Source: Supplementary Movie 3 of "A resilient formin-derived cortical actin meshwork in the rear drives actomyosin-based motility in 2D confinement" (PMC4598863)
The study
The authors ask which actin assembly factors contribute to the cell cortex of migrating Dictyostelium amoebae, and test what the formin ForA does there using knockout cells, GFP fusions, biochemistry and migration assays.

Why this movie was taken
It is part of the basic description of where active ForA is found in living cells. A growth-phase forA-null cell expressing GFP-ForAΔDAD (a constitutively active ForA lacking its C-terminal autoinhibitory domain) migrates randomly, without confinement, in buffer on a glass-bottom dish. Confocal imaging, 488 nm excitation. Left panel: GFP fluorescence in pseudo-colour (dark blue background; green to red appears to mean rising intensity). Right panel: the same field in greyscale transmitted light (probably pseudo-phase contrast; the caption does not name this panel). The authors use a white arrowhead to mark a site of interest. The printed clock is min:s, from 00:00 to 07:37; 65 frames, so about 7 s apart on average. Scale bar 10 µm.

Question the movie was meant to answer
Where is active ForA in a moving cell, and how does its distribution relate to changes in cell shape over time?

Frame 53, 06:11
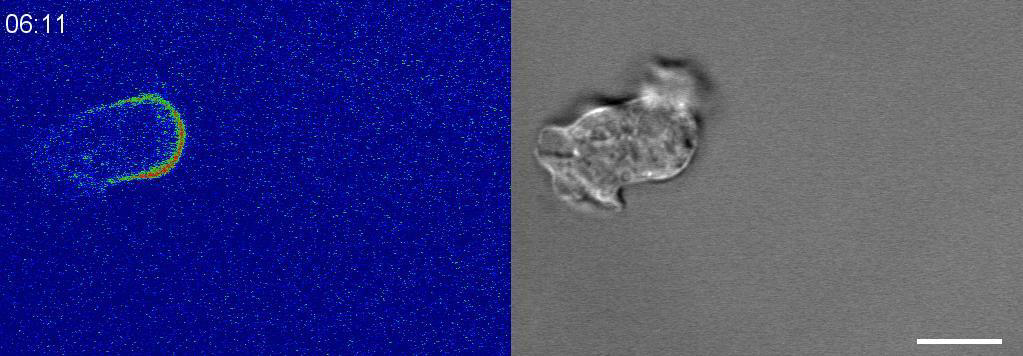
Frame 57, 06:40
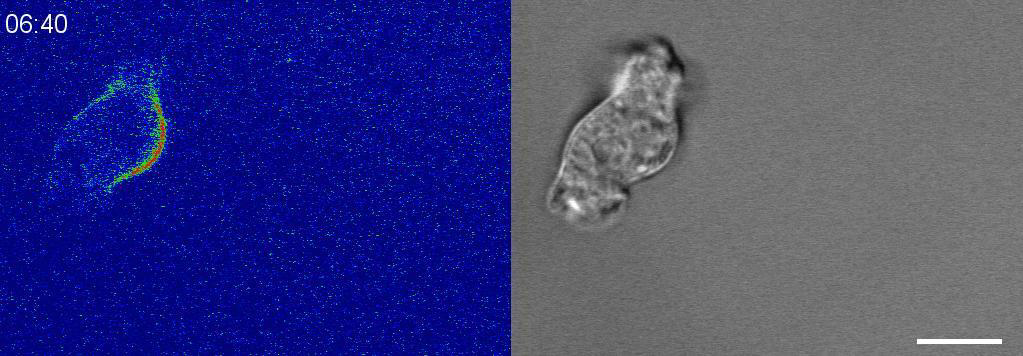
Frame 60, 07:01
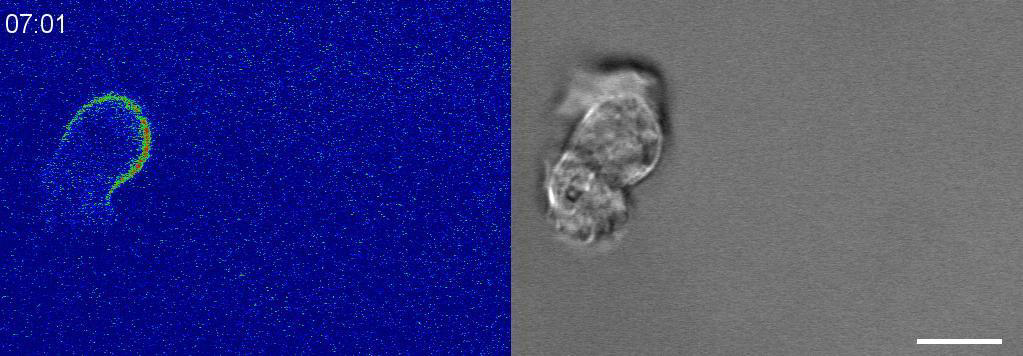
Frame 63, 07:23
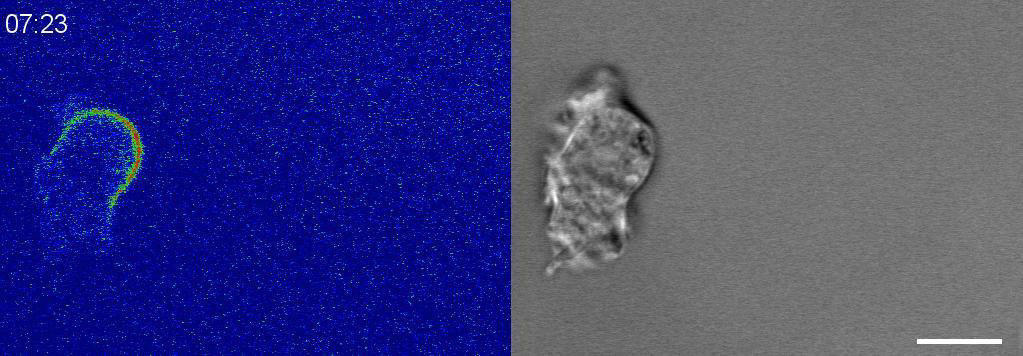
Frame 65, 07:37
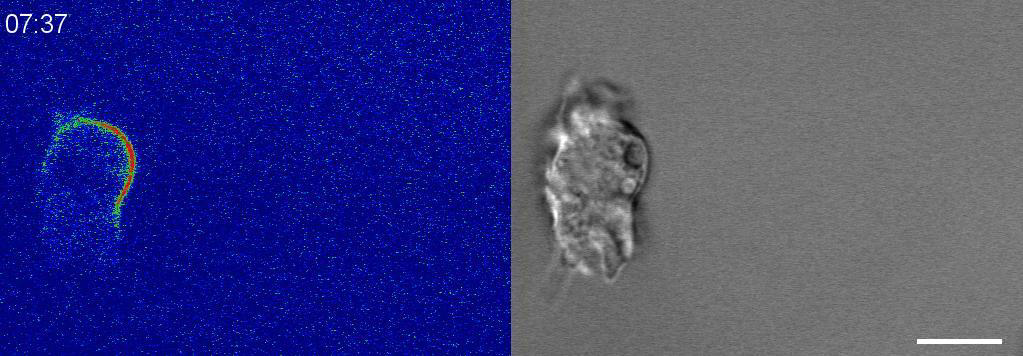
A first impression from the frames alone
ForA lines the neck of an extension, then closes across its base while a pale sheet remains outside. Seen: at 06:26–06:40 two ForA-lined edges flank an opening with scattered GFP beyond. At 06:54–07:09 a continuous rounded ForA arc spans the former opening, while a pale, granule-poor sheet is still visible outside it. Withdrawal of granular cytoplasm and arc closure occur over the same steps. Inference: the plane may cut retracted cortex beneath an overhanging sheet, which is the simplest reading. More interestingly, ForA may assemble a cortical partition or constricting collar between cell body and protrusion, expelling granular cytoplasm from it. Blebs are known in other work to leave an old cortex at their base, but here the line is lost and then forms again.

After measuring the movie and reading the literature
Formin arc is probably outer cortex, not partition
In one crawling amoeba, a line of the protein ForA opened where a side extension entered the imaged slice and returned about 20 seconds later; the pale sheet left outside the line is most likely part of the extension above or below the slice, not a compartment sealed off by ForA.

The test that would settle this, a depth stack with a membrane marker, cannot be run on these data. Everything below concerns one event in one cell, plus one partial repeat in Movie 4.

Active ForA coats the rear of this amoeba. As an extension appears at the upper rear corner, the ForA line opens for three frames and returns. Its weakest point falls from 96 to 21 and recovers to 93 by frame 60, while another part of the rear stays at 128-148 in frames 53-59. A pale sheet remains outside the restored arc in transmitted light. The observation is therefore real.

A ForA-built partition is not needed to explain it. A sheet already lay outside an unbroken arc in 5 of 5 frames before the opening. After closure, sheet GFP was indistinguishable from empty field in 3 of 5 frames, 60-62, whereas an in-plane front lobe was GFP-positive in 7 of 8 frames. The sheet's rim was blurrier than the body's bare rim in 21 of 21 frames. The neck did not narrow steadily before closing. In Movie 4, a blurred sheet with no GFP above background sat beside an unbroken ForA contour for eight frames; Movies 1 and 2 could not test the point.

Several measurements do not fit neatly. GFP outside the arc was still above background in frames 58-59, and one frame-59 sheet position matched the front. The front control failed in frame 57. The rim stayed blurred even while the extension carried GFP in the slice. Fine texture in the sheet rose again to body level in frames 61-62, so texture does not show defocus. These results keep open a thin in-plane sheet and, weakly, a brief closing collar.

The best reading, at about 85%, is that the confocal slice shows the outer cortex of the cell body while transmitted light adds an extension above or below it. What is seen is the line's loss and return and a sheet without detectable GFP once closure is complete. What is untested is the sheet's depth, the membrane's path, and whether ForA rebuilds there or body cortex simply re-enters the slice.

The source paper already reports loss of ForA at new rear extensions; Fig. 1b shows an earlier event in this same cell, with return, and Supplementary Fig. 2c links ForA to retracting edges. This event adds a second instance, not a new structure. Searches found no matching collar.

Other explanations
1. ForA partition or constricting collar, about 4%. For: line returns within 1-2 frames; residual GFP outside in frames 58-59. Against: sheet outside an unbroken arc before opening (5 of 5 frames); no steady neck narrowing in 3 frames; GFP at background in 60-62. Myosin, membrane and forA-null comparisons are untested.
2. In-plane sheet that is very thin or excludes the GFP fusion, about 10%. For: thin sheets contain little cytosol; texture in 61-62 not lower than body. Against: blurred rim; granule-poor front lobe is GFP-positive in 7 of 8 frames, although it may be thicker.
3. Bleb leaving old cortex at its base, about 1%. Against: the line is lost as GFP-positive granular material enters.
4. Focus drift, bleaching, repeated frames: rejected; steady control sector, no near-identical frames.

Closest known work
Nearest: PMC4598863 (source; passages opened, Figure 1 viewed). Same: ForA lost at a rear extension and back afterwards, same cell. Left as new: only a second, undescribed instance plus the sheet geometry, which is probably an optical-section effect.
PMC7725310 (passages opened): forAEH-null cells start more pseudopods; agrees that formin cortex inhibits protrusion; no ForA imaging at a neck.
PMC3212573 (passages opened): side bumps retracting at the rear and cells partly off the substrate; makes out-of-plane extensions ordinary; no ForA.
PMC12699424 (opened, only abstract-level text available): new cortex forms in blebs while old cortex degrades; a different event.
PMC5614560 and PMC4110400: search abstracts only. PMC6397521: could not be opened.

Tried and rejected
- Duplicate frames, bleaching, global focus change: not the cause.
- Neck narrowing: no trend in 3 frames.
- Texture as a focus measure: inconclusive, since sheet texture rose again in 61-62; an earlier reading of it as clear defocus is withdrawn. Replaced by rim sharpness, which supports blur but does not separate the open frames well.
- Automatic front mask included much empty area and was dropped for hand-placed disks.
- Circle fits for frames 42-44 were unreliable; centres for 54-58 were interpolated.
- Literature searches for a formin collar at a bleb or protrusion neck found no matching case.

